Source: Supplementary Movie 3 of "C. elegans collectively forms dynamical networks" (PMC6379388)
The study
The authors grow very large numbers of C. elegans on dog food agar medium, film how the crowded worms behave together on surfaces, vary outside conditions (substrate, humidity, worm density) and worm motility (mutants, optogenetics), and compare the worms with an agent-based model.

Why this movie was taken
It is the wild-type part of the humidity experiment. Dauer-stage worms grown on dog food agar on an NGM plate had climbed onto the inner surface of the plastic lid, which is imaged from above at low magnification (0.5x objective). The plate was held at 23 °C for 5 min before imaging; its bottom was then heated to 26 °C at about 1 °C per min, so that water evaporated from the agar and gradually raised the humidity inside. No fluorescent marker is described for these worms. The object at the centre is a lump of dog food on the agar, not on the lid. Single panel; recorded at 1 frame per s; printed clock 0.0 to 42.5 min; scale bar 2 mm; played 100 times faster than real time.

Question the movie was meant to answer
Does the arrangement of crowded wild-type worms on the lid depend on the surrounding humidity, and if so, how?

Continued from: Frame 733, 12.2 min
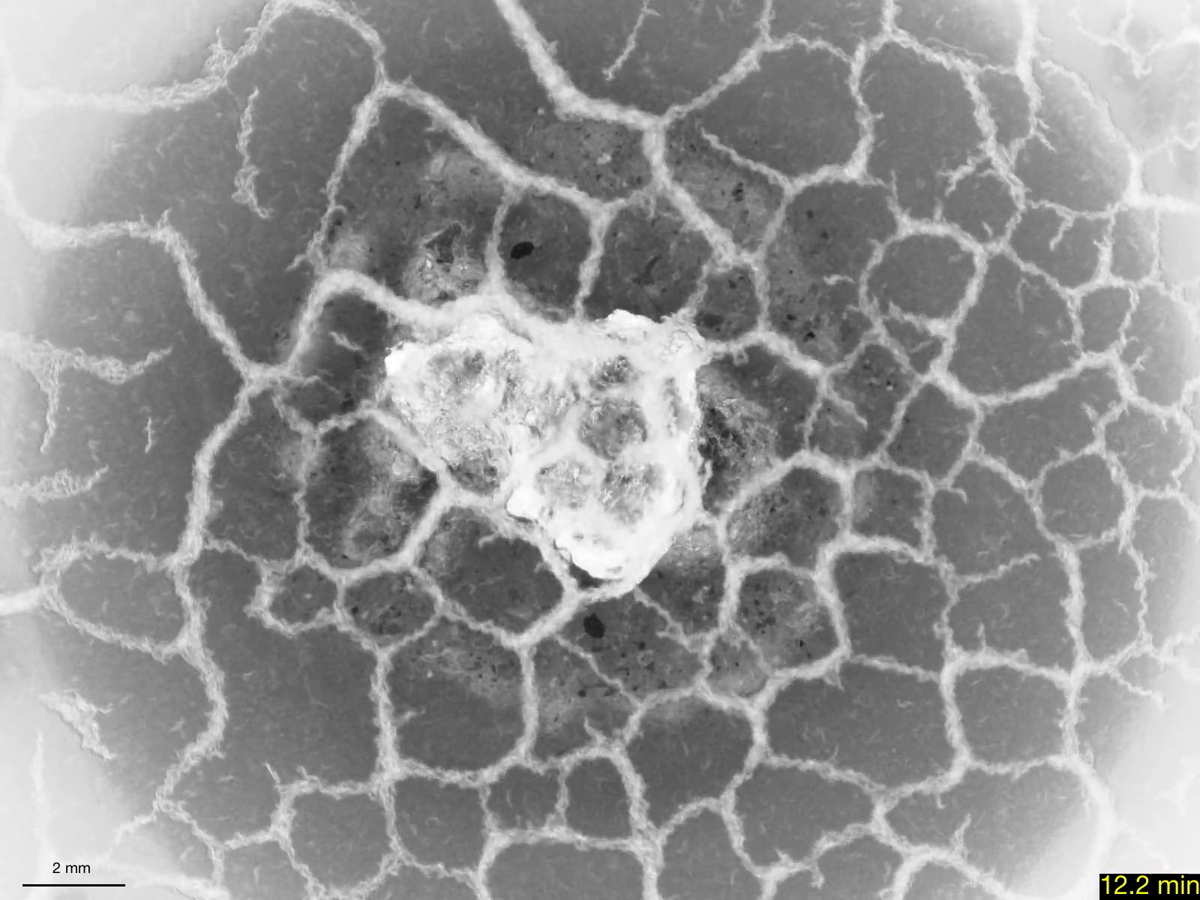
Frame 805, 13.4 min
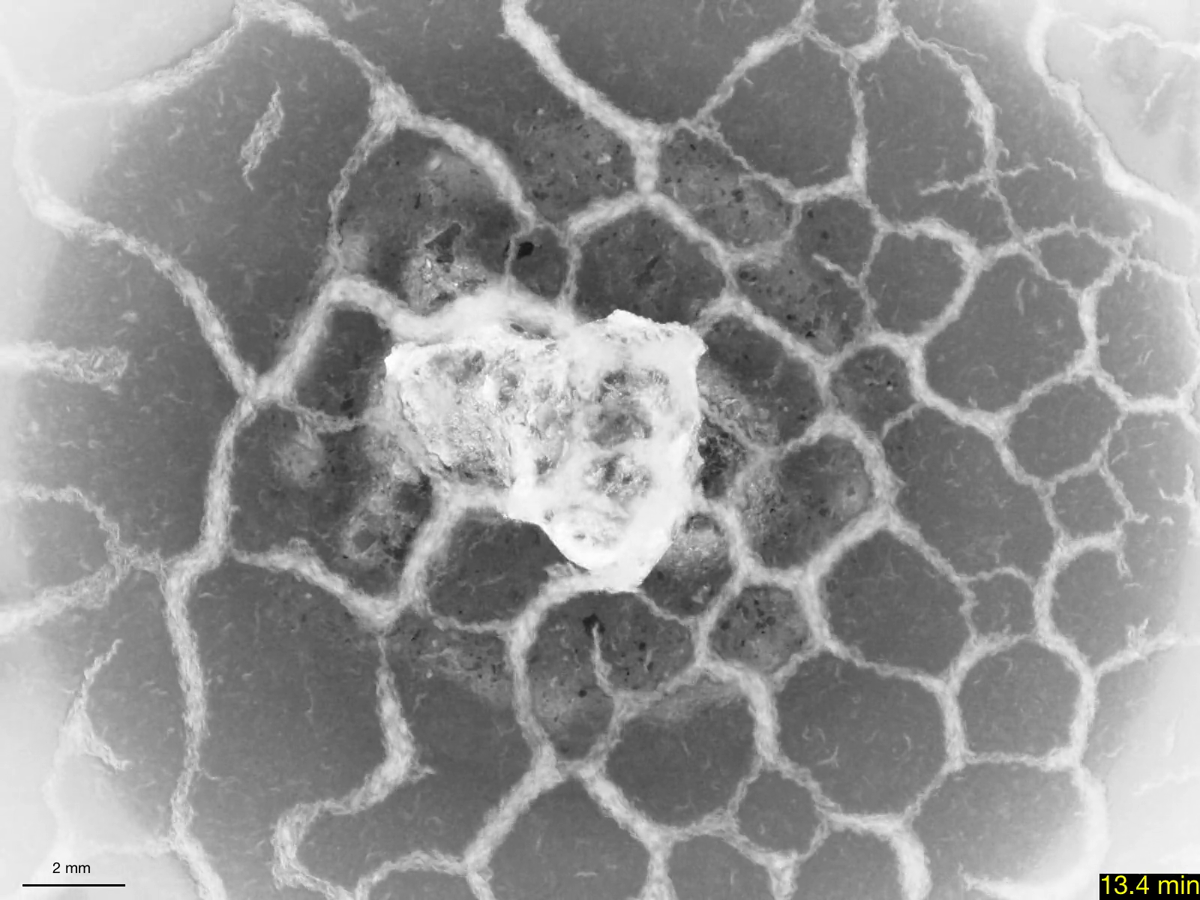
The dauers are now removing compartments in two ways. Beside the food, one about 1.5 mm across shrinks over roughly a minute until its walls meet and fuse into the heavy bundle next to it. Its worms probably zip together from the corners, where wet contacts are closest, much as line tension closes a small cell in a foam, though here crawling worms, not gas pressure, move the walls. Below and left of the food, other walls thin and disappear, some within about 10-20 s, merging neighbouring compartments into spaces of 2.5-3 mm or more. The surviving walls are often thick, smooth and curved, and some persist throughout.

Coarsening still leaves failures. Above the food, a heavy link shrinks to thin threads, so worms must have left it. Below the food, a thin dividing strand detaches early and remains as a free-ending twig; a wall across a compartment is therefore less secure than I implied by saying it persisted.

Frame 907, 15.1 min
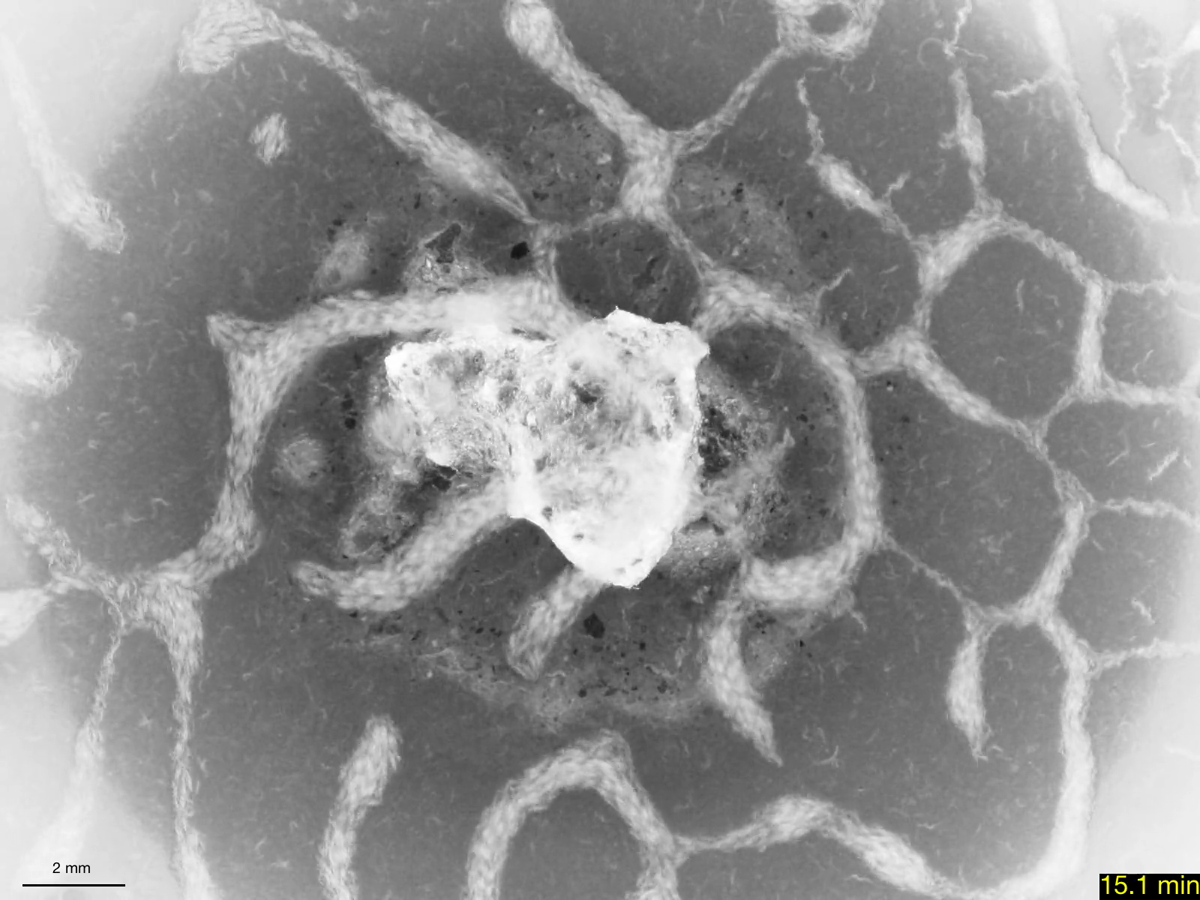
The dauers are now breaking the connected network into separate thick arms. Around and below the food, thinner walls empty and fail faster than new ones form, so closed compartments open into spaces several millimetres wide. The surviving bundles swell to roughly 0.8-1 mm, probably because worms leaving failed walls drain into them. Beside the food, the wall between two compartments thins and parts at about 14.2-14.5 min; the kinked boundary they shared then smooths into one broad arc, as expected if wet contacts act like line tension.

Free ends also behave differently. Earlier they were mostly fine, probing twigs, whereas many are now blunt and packed with worms. The long open-flank boundary thins, detaches and recedes to a stub, and an isolated fragment there compacts. Thicker films probably make leaving a bundle harder, though warmth-altered motility could contribute.

The side opposite the open flank keeps some closed compartments, so the transition is uneven. Coarsening therefore does not simply enlarge the mesh, as I implied; it can destroy its connectivity.

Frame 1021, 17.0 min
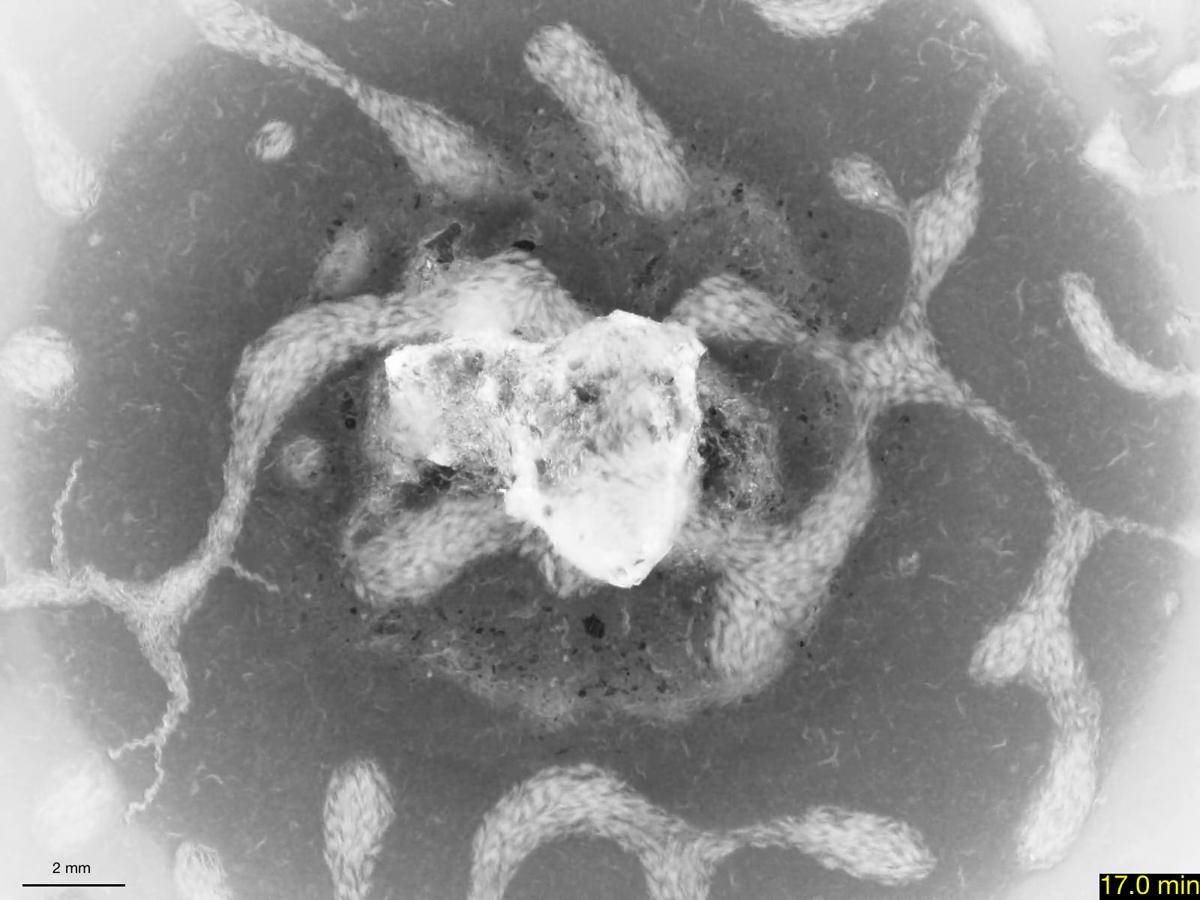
The dauers complete the breakup of their network into compact aggregates. The side opposite the open flank kept closed compartments until about 15.7 min, but by 16.1 min most have opened, leaving branched arms and a detached arc. Arms shorten as they widen: one above the food loses its links and becomes a blunt, isolated rod about 1.1 mm across. Small fragments round up, as expected if wet contacts reduce exposed edge.

Beside the food, a bundle and its side branch zip together from their junction into a mass roughly 1.5 mm wide, while its connection above narrows to a neck. Worms probably leave the neck for the wider body, where capillary contacts are more numerous.

The change is not strictly one-way. On the open flank, a thick, blunt junction thins after 16.7 min and extends kinked twigs within about 20 s, so worms can still leave aggregates quickly. Local drying could allow this, but a burst of motility could too.

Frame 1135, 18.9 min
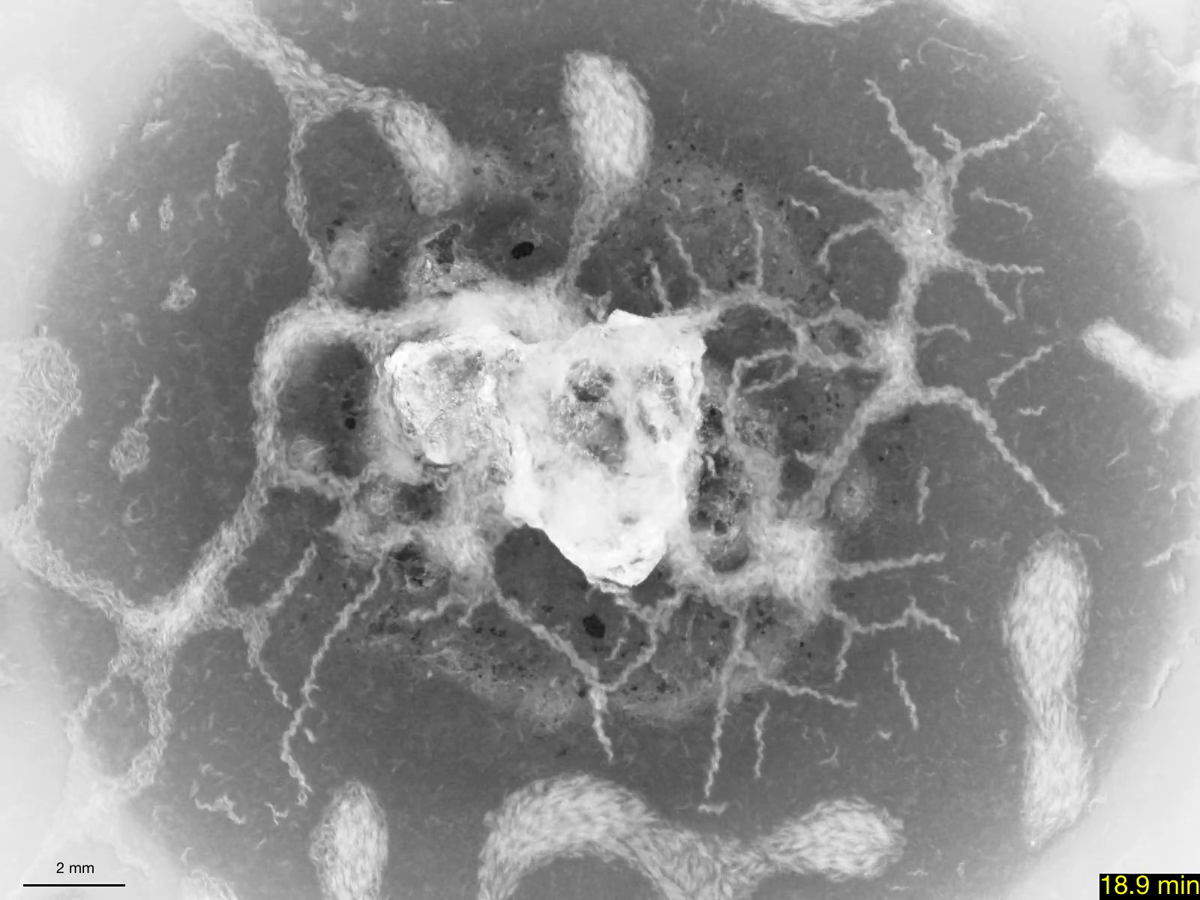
The dauers abruptly reverse course: their compact aggregates burst into thin, kinked branches, and those branches start rejoining into a network. What I described as completed breakup was therefore reversible, and the earlier sprouting on the open flank now looks like its first sign.

The change travels. It reaches the arm beside the food by 17.7 min and the mass above it by 17.9, then the masses below and opposite between 18.2 and 18.6; the far end becomes star-shaped by 18.9. That is about 0.15 mm per second overall, near crawling speed. Most isolated aggregates stay compact, including a thick one that lost its link before the change arrived, though a few small detached ones also disperse.

Contact therefore probably helps spread it, either as active worms rouse neighbours or as water drains along connected films and weakens adhesion. A uniform change in humidity alone would not explain compact and branched groups side by side.

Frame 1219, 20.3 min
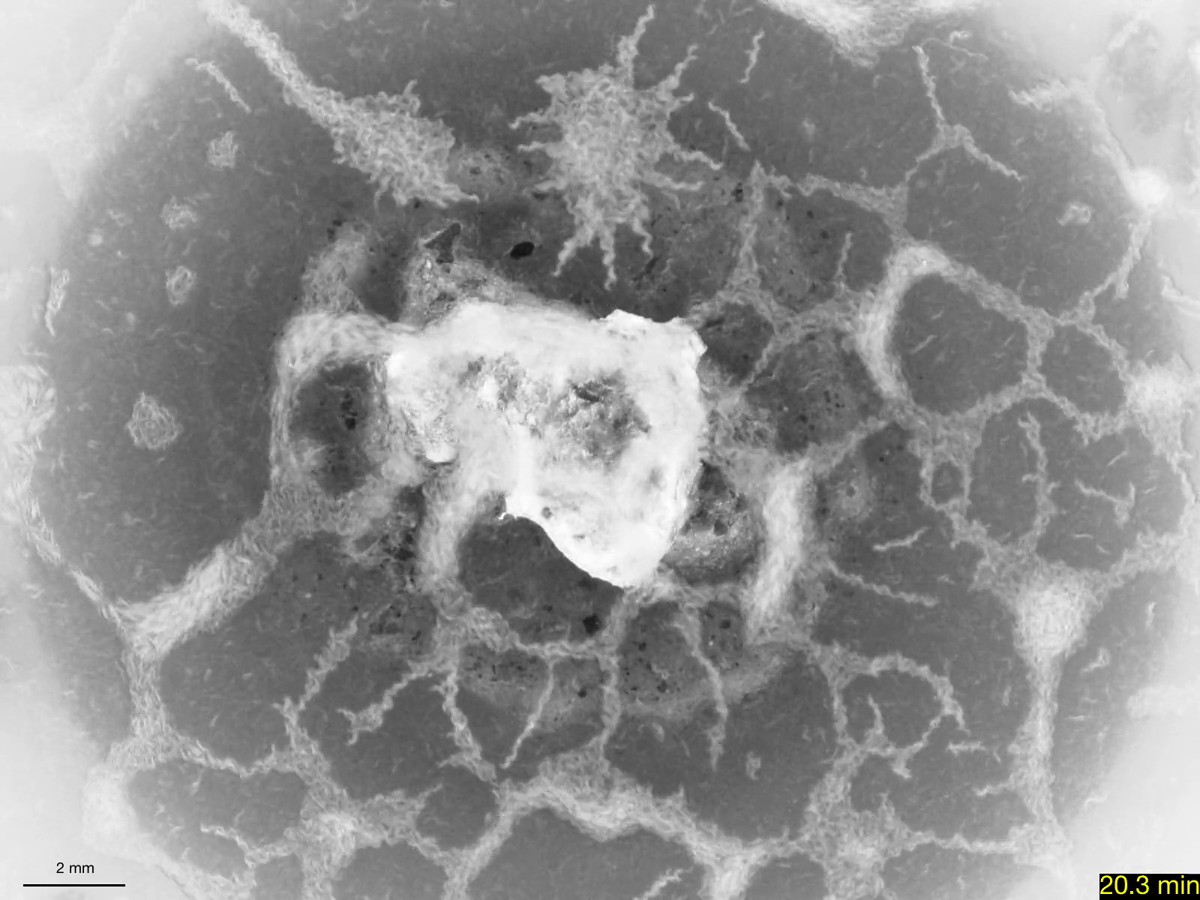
The dauers spread the reversal to most of the large aggregates that had stayed compact, and the released worms rebuild a network within about a minute. A branch growing from the arm beside the food nears the lone aggregate beyond it; by 19.2 min they have met and that aggregate bristles with kinked twigs. The arch below the food sprouts similarly, but its attached far end stays smooth until about 19.4 min and bursts by 19.5-19.6. This delay supports spread through contact, near crawling speed, by roused neighbours or water redistribution.

Contact is not a complete explanation: the rod-shaped aggregate above the food had been touched by a thread from the food for well over a minute, yet it and the nearby arm end stay compact until at least 20.2 min, then both burst by 20.3, perhaps under a shared cue. On the open flank, detached fragments left by the outburst curl up into small, fuzzy round clusters, as expected if wet contacts gather stray worms.

Meanwhile, twigs meet and close compartments about 1.5-3 mm across on the opposite side, and worms repack into thick bundles and a dense knot. Coarsening has probably resumed, so aggregation and dispersal may alternate.

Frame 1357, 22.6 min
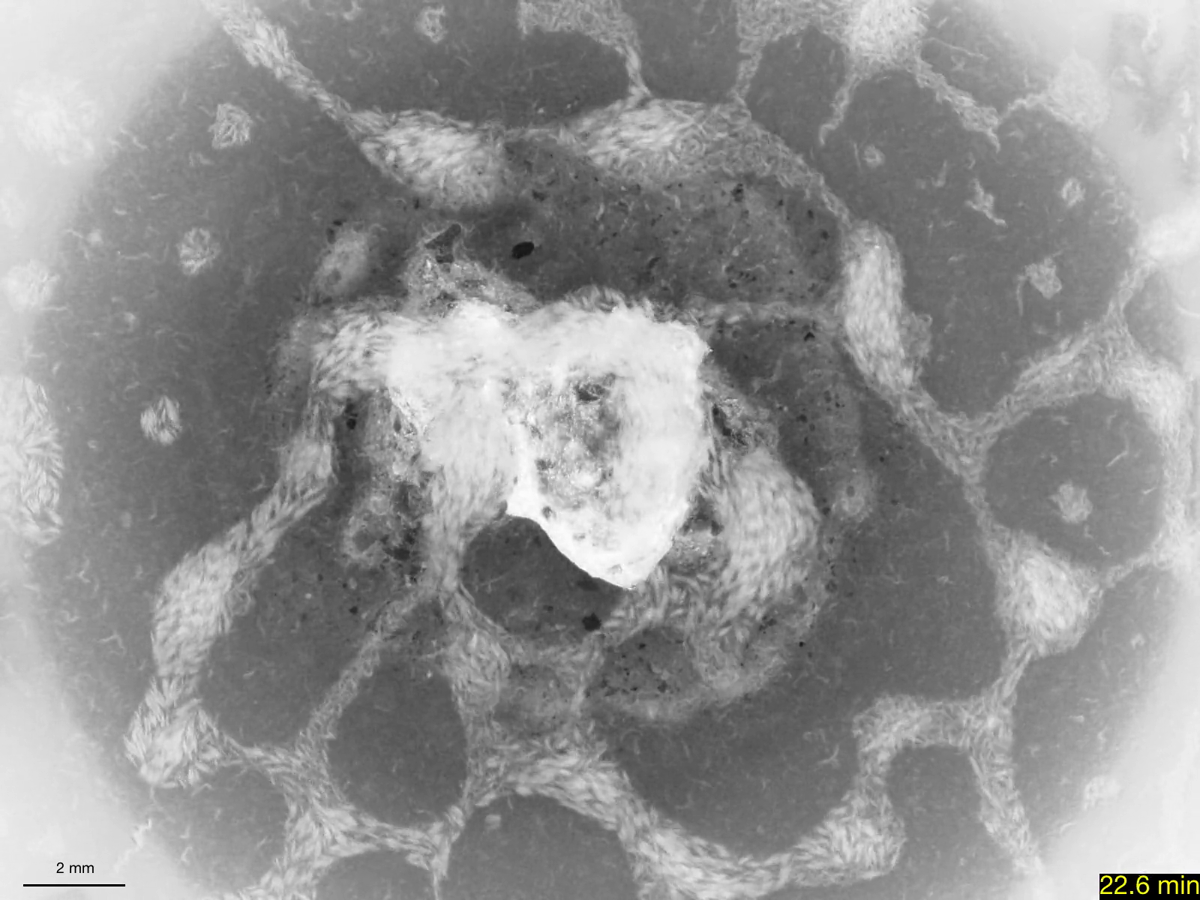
The dauers run the cycle again: the mass above the food, just burst open at 20.3 min, sends twigs that enclose compartments 1.5-2 mm across by 20.7, then its worms withdraw into thick bundles. By 21.8 a single thin wall crosses this region, and by 22.2 it is gone, leaving a space over 6 mm long. The opposite side follows later, its small compartments giving way to one ring about 3.5 mm across, with a compact cluster stranded inside.

This supports resumed coarsening, now completed locally in about 2 min rather than the first 15. The air is probably already moist, so wet contacts capture worms quickly; warmth-altered motility could add to this. Worms in the heavy bundles lie mostly along the bundle's axis, as expected if capillary attraction packs slender bodies side by side.

Unlike at 17 min, most bundles remain linked. On the open flank, the small round clusters tighten and their texture becomes coarser, and none opens while no branch reaches them. Because a round cluster there did unravel during the first outburst as a branch approached and joined it, this is consistent with contact helping release.

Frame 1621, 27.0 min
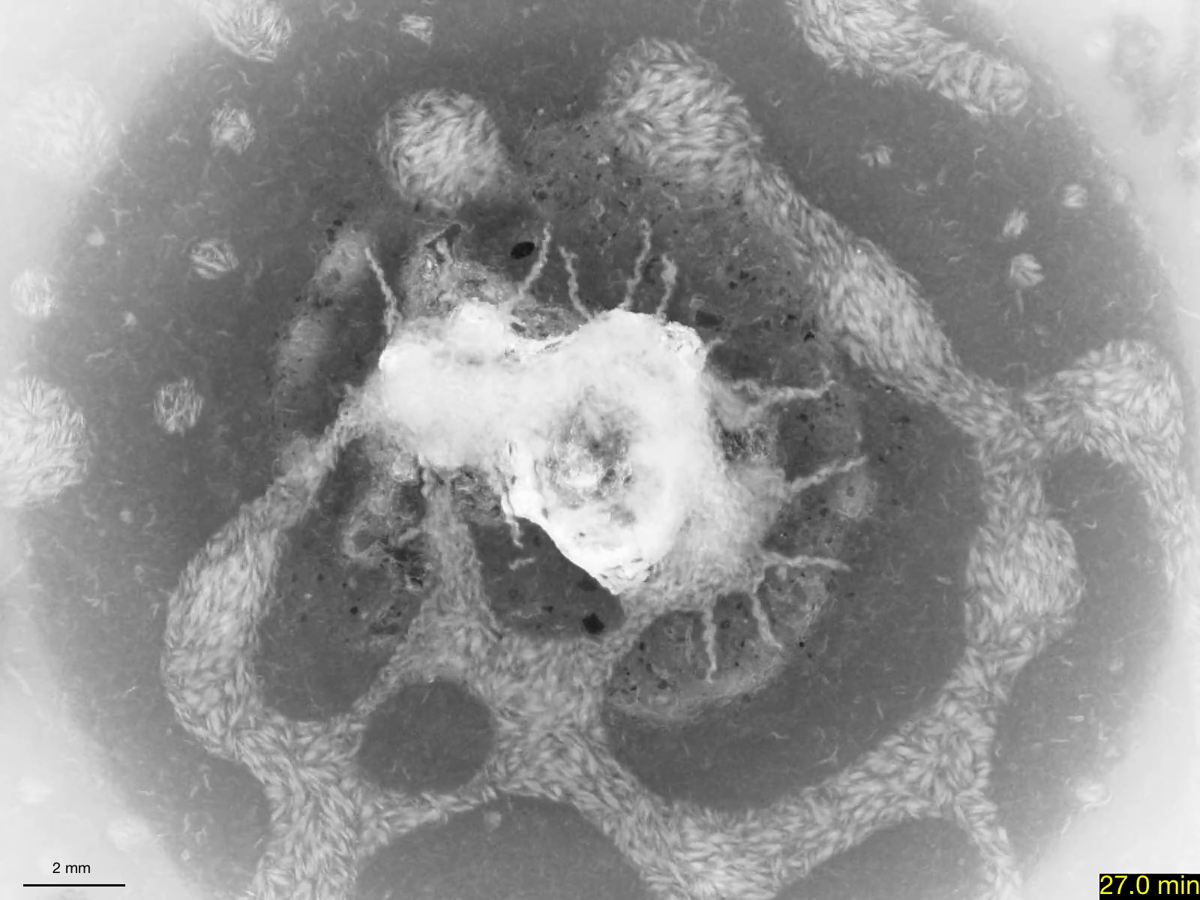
The dauers finish packing, hold a quiet compact state, then begin another outburst from the mass around the food. By 23.3 min several thin links beyond the food are gone and a small loop beneath it has closed. A kinked bundle then straightens, and by 24.8 the detached mass above the food has shortened into a blunt body about 2.3 mm across. Until 26.2 outlines barely change, as expected when wet contacts hold worms firmly in place.

The quiet state then ends suddenly. Between about 26.6 and 26.8 min the packed-worm texture becomes fine and disordered across the central mass, first on one lobe and within roughly 10 s on the other, some 7 mm away. By 27.0 about a dozen thin, kinked twigs, mostly 1-1.5 mm long, radiate from most of its perimeter. Most outer bundles stay smooth, even where connected.

Such near-simultaneous release is several times faster than crawling worms could carry it, which favours a cue shared inside the mass. Oxygen depletion or carbon dioxide accumulation in this dense crowd could rouse the worms: in feeding swarms, worms speed up at very low oxygen, and covering a swarm makes it fall apart [PMC7202895]. Local drying is another possibility, but a lid-wide humidity change alone fits poorly.

